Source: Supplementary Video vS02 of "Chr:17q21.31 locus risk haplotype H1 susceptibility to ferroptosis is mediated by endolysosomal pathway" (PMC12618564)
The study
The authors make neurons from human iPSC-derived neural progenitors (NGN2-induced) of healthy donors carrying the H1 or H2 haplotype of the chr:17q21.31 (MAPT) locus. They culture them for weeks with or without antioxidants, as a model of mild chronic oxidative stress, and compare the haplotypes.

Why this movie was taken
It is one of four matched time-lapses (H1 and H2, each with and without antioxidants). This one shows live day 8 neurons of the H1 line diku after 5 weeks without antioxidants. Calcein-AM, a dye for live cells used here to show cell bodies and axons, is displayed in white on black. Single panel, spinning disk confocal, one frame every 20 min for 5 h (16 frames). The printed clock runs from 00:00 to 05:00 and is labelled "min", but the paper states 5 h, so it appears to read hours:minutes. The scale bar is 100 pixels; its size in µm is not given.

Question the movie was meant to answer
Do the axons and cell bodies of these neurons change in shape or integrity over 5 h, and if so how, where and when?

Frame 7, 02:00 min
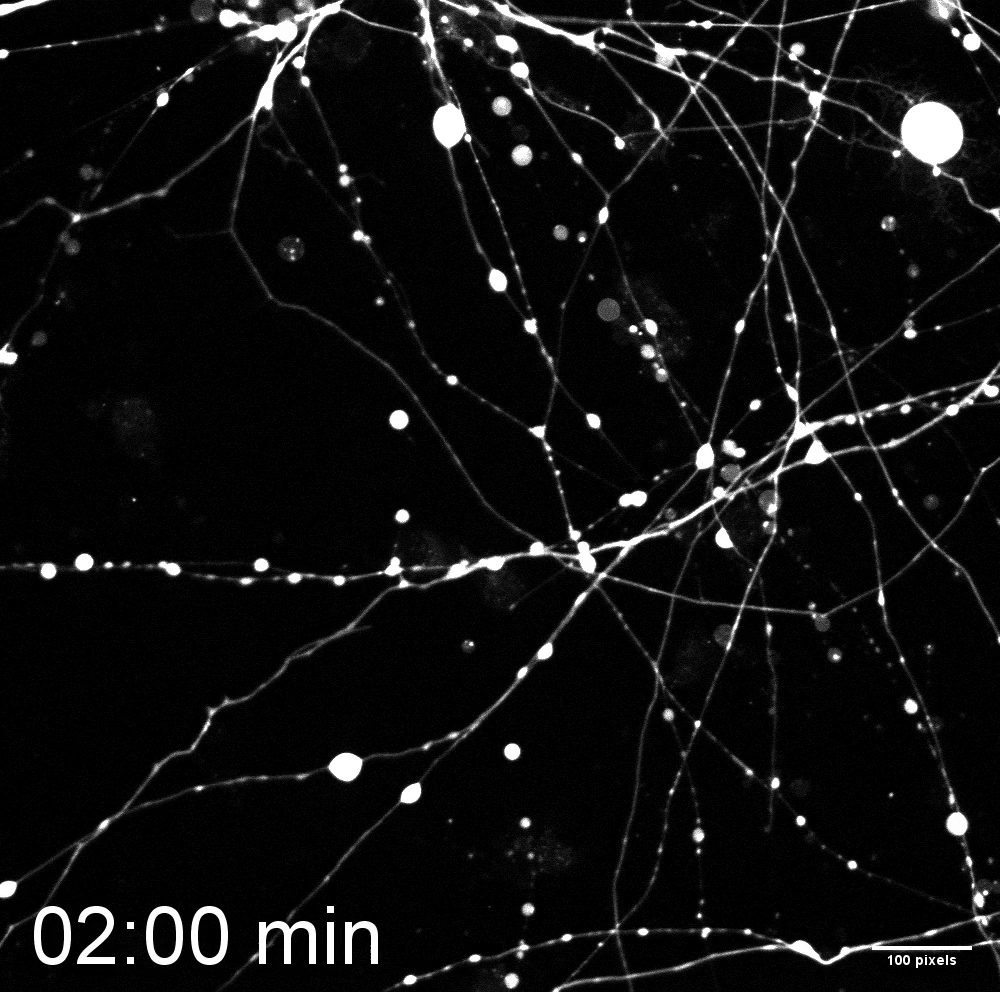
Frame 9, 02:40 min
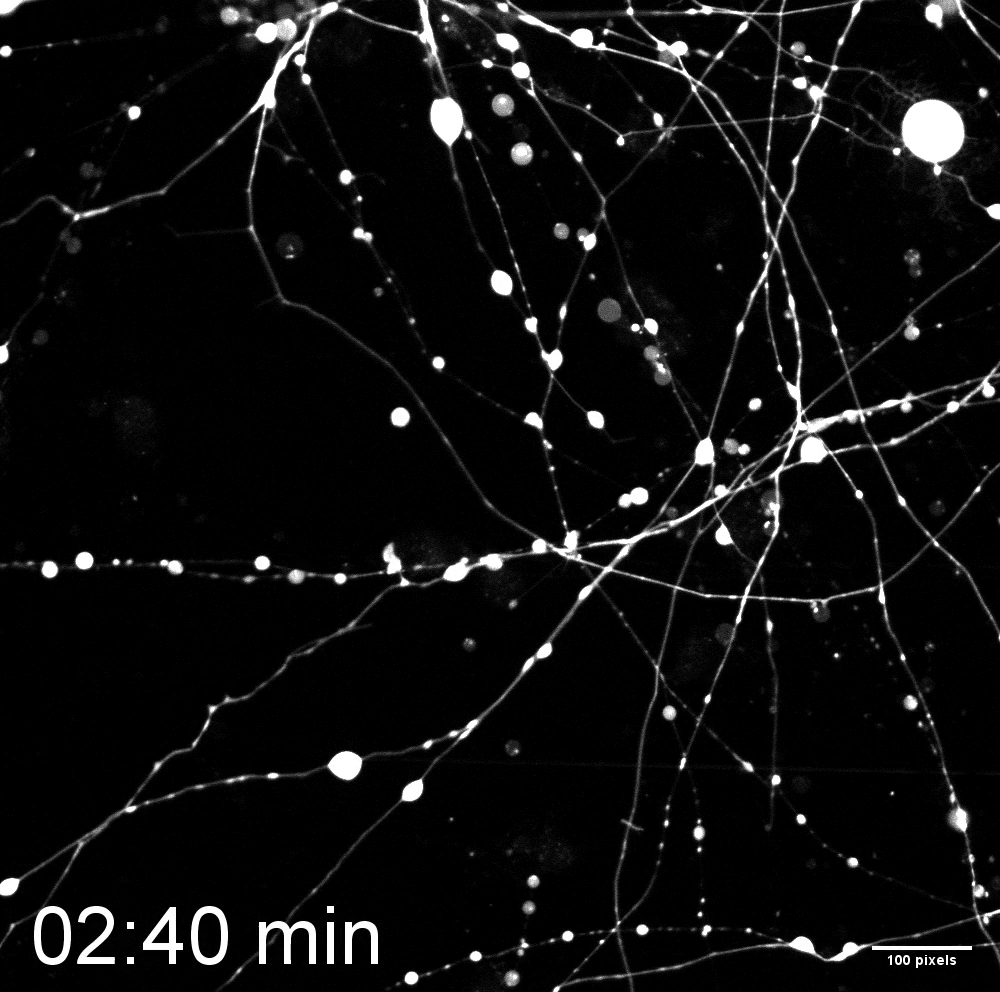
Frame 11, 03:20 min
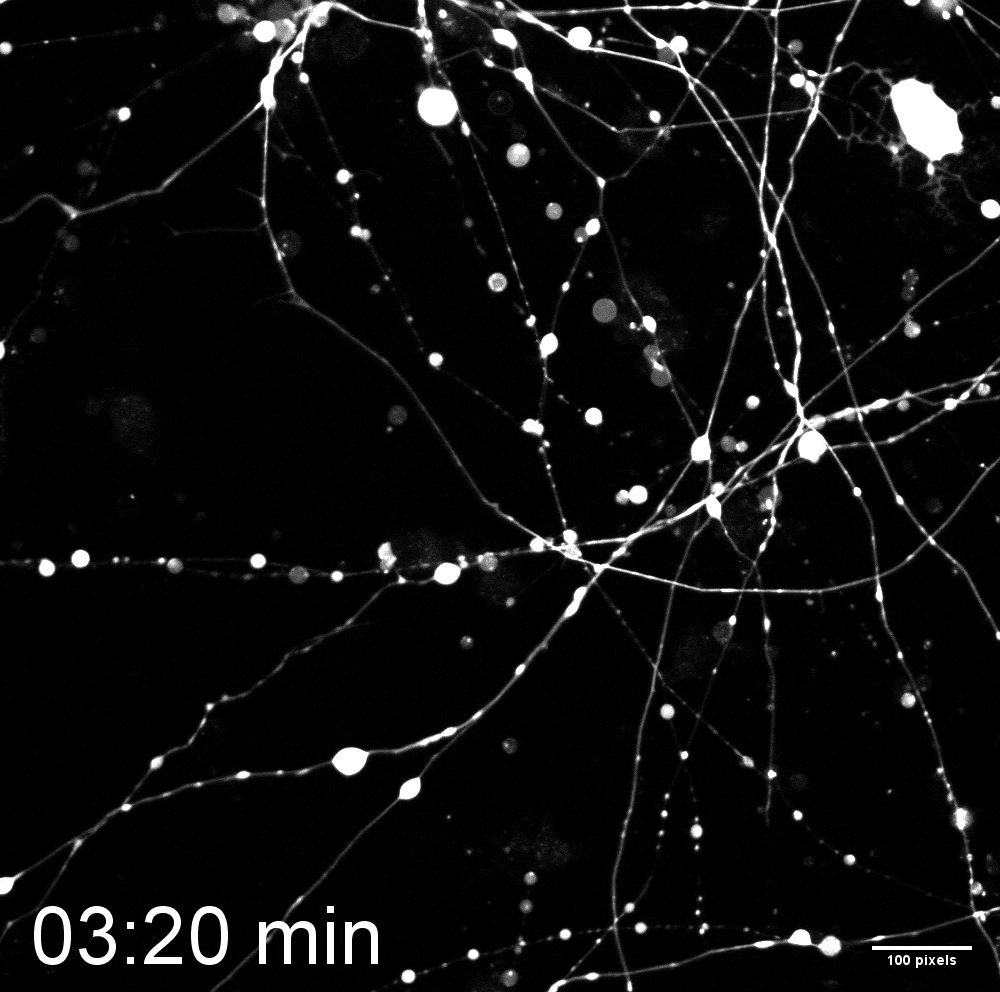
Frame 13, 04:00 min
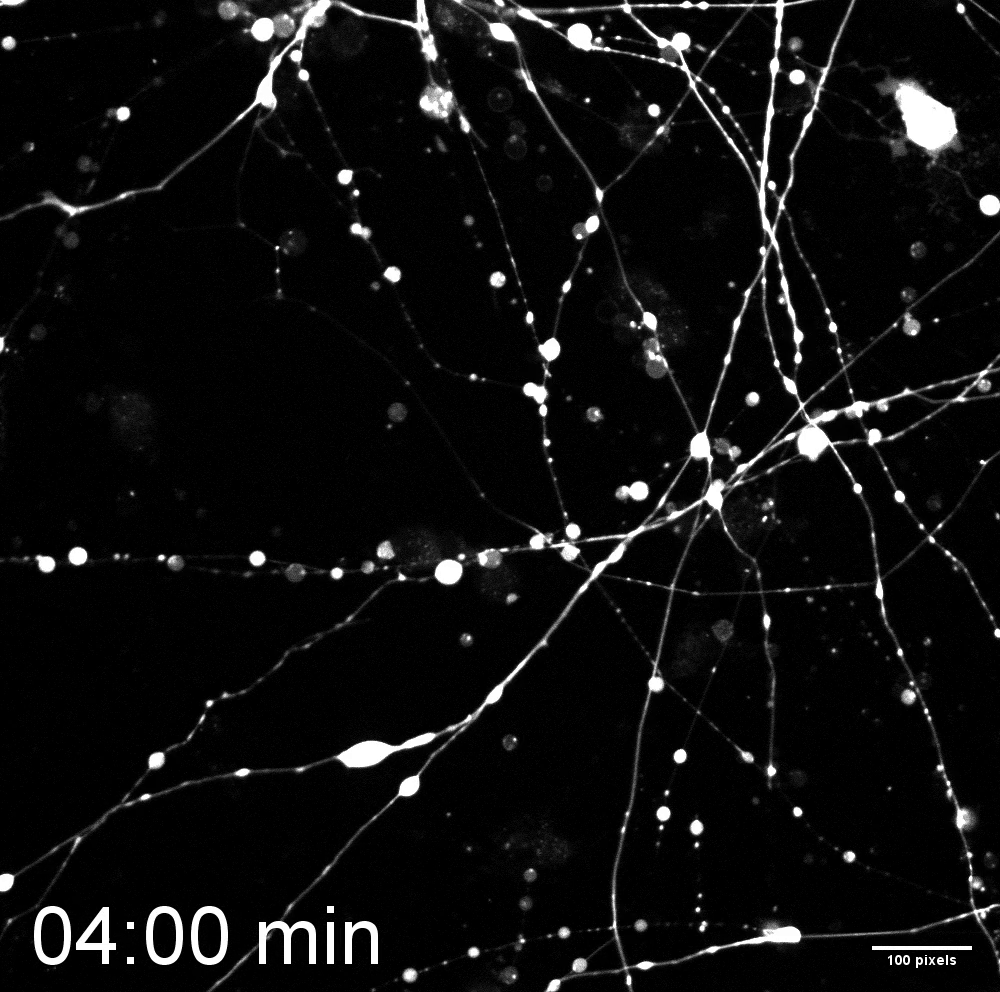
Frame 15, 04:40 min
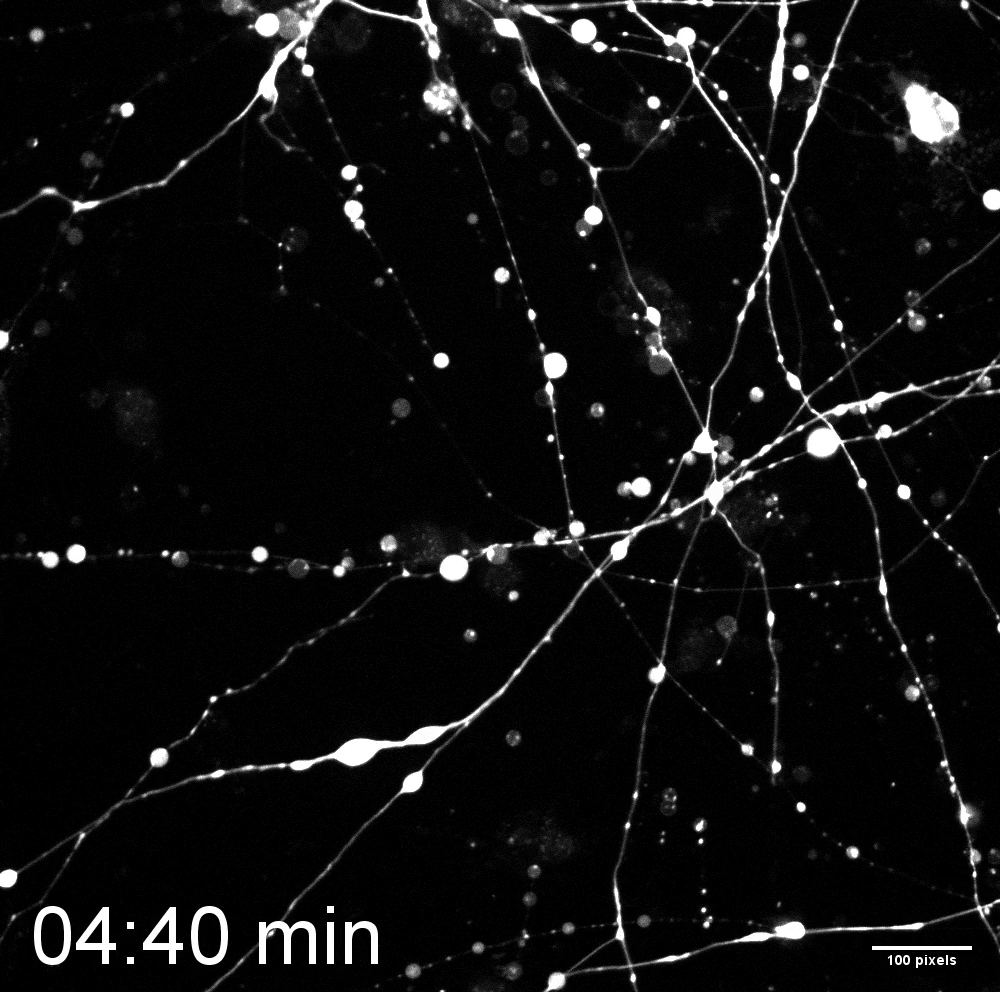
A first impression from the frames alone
A strand that became a row of beads looks continuous again within about 40 min. Seen: this strand is a row of distinct beads at 01:40-02:00, but by 02:40 it is a thick, mostly continuous irregular line, and it remains so to 05:00. The left arm of the same bundle stays beaded. Inference: cytoplasm may have re-entered the links, so beading may be reversible in one part of a bundle and fixed in another. Alternatively, a second axon zipped onto the strand and hides the beads.

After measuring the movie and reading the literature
Apparent axon recovery is two overlapping axons
The beaded strand that seems to become whole again is, wherever its parts can be told apart, two axons side by side: one breaks into beads and does not come back, while its unbroken neighbour stays and brightens.

The first reader saw an axon strand bead at 01:40-02:00 and look whole by 02:40, and asked whether beading can reverse. First the limits: this is one strand in one movie, no label separates single axons, and a short stretch near the node cannot be resolved. There, the line did become brighter and more even at frames 9-11 (CV 0.20-0.27 before, 0.07-0.15 then), though it became uneven again at frames 12-14.

Everywhere the parts can be told apart, the strand is two axons. Before beading, two lines run side by side and diverge to the right, 8-11 pixels apart. The lower one, B, breaks into beads at frame 6. On 2 of 2 stretches where B can be followed it does not recover. To the right, the share of its path that is dark rises from 0 to 0.31 at frame 6, 0.67 at frame 9 and 0.82-0.86 in frames 13-16. To the left, where B runs largely alone, the bright share falls from 1.0 to 0.41-0.45. The upper line, A, shows no gap in 16 of 16 frames, although B may add signal to part of that measure. One round bead of B sits beside the line, not in it, from frame 6 to 12 and dims.

What changes at frame 9 is the brightness of A, with swellings that shift position and remnants of B gathering against it. Why A brightens is untested. Focus or display change is unlikely: sharpness and background show no step. The reader's remark that the left arm stays beaded is confirmed.

A whole-field screen for lost and regained links flagged 28 of 855 lost pixels, none on this strand, but it flags similar or larger shares in movies without general beading, so it is not evidence either way. The other matched movies lose 1.5-2.7% of ridge pixels against 19% here, and offer no second case.

The source paper already says that blebs grow while axons thin before death; its Fig. 1F shows only the first frame. The nearest known result is asynchronous fragmentation of neighbouring axons in injured nerve (PMC549193). Reversible varicosities are known elsewhere (PMC7886671), but this strand does not add a case. The apparent recovery is best read as an overlap artefact.

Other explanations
1) True reversal of beading in one axon (about 0.05; only the unresolved proximal part leaves room). For: that part brightens and its CV falls from 0.20-0.27 to 0.07-0.15 at frames 9-11. Against: B is lost on both flanks, and the evenness is not kept (CV 0.19-0.26 in f12-14).
2) A newly zipped axon covers the beads (about 0.1 as a contributor). For: neurites at the node move in frames 3-9. Against as the main cause: A is already beside B at frame 1.
3) Focus or display change (about 0.02). Against: no sharpness step, steady background, opposite changes in neighbouring pixels.
4) B's remnants alone make the thick line (minor contributor at x 850-885). Against as the whole cause: A brightens at x=905 in f9-10 while the bead is still separate.

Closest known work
Nearest: PMC549193 (passages opened): YFP axons in cut or crushed mouse nerve fragment abruptly and asynchronously, intact beside fragmented. Same: neighbours break at different times. Differs: nerve injury, not human neurons under oxidative stress. Nothing of substance is left as new; this is one more pair of axons.
PMC7886671 (passages opened): review of reversible varicosities after fluid puffing (half recovery over 20 min) and spontaneous recovery in EAE. Same: the proposed reversal. Differs: here the beaded axon does not recover.
PMC5478281 (passages opened): axon shafts zipper and unzipper in culture; relevant to rival 2.
PMC12618564 (source, passages opened): reports beading, not recovery.
PMC7221066 (search result only): oxidative-stress axon fragmentation in SPAST patient neurons.

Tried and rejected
A minimal-cost path along A jumped between ridges in frames 1, 3 and 5, so its minima are not used; replaced by a fixed-path measure. An automatic bead track was pulled off after frame 12. A fixed-box minimum for proximal A clipped the ridge. Strand width at x=855 (4.8-9.6 px) showed no lasting step.
A whole-field screen for links lost and regained flagged 28 of 855 lost ridge pixels (3%) in 6 places, none on this strand. It also flagged 6 of 190, 65 of 285 and 18 of 171 in movies without general beading, so it mostly cannot tell recovery from neurites moving sideways. I looked at the area of 4 of the 6 places: moving neurites and migrating swellings, no clear reconnection by eye; 2 were not inspected. So I do not claim that no axon anywhere in the movie recovers.

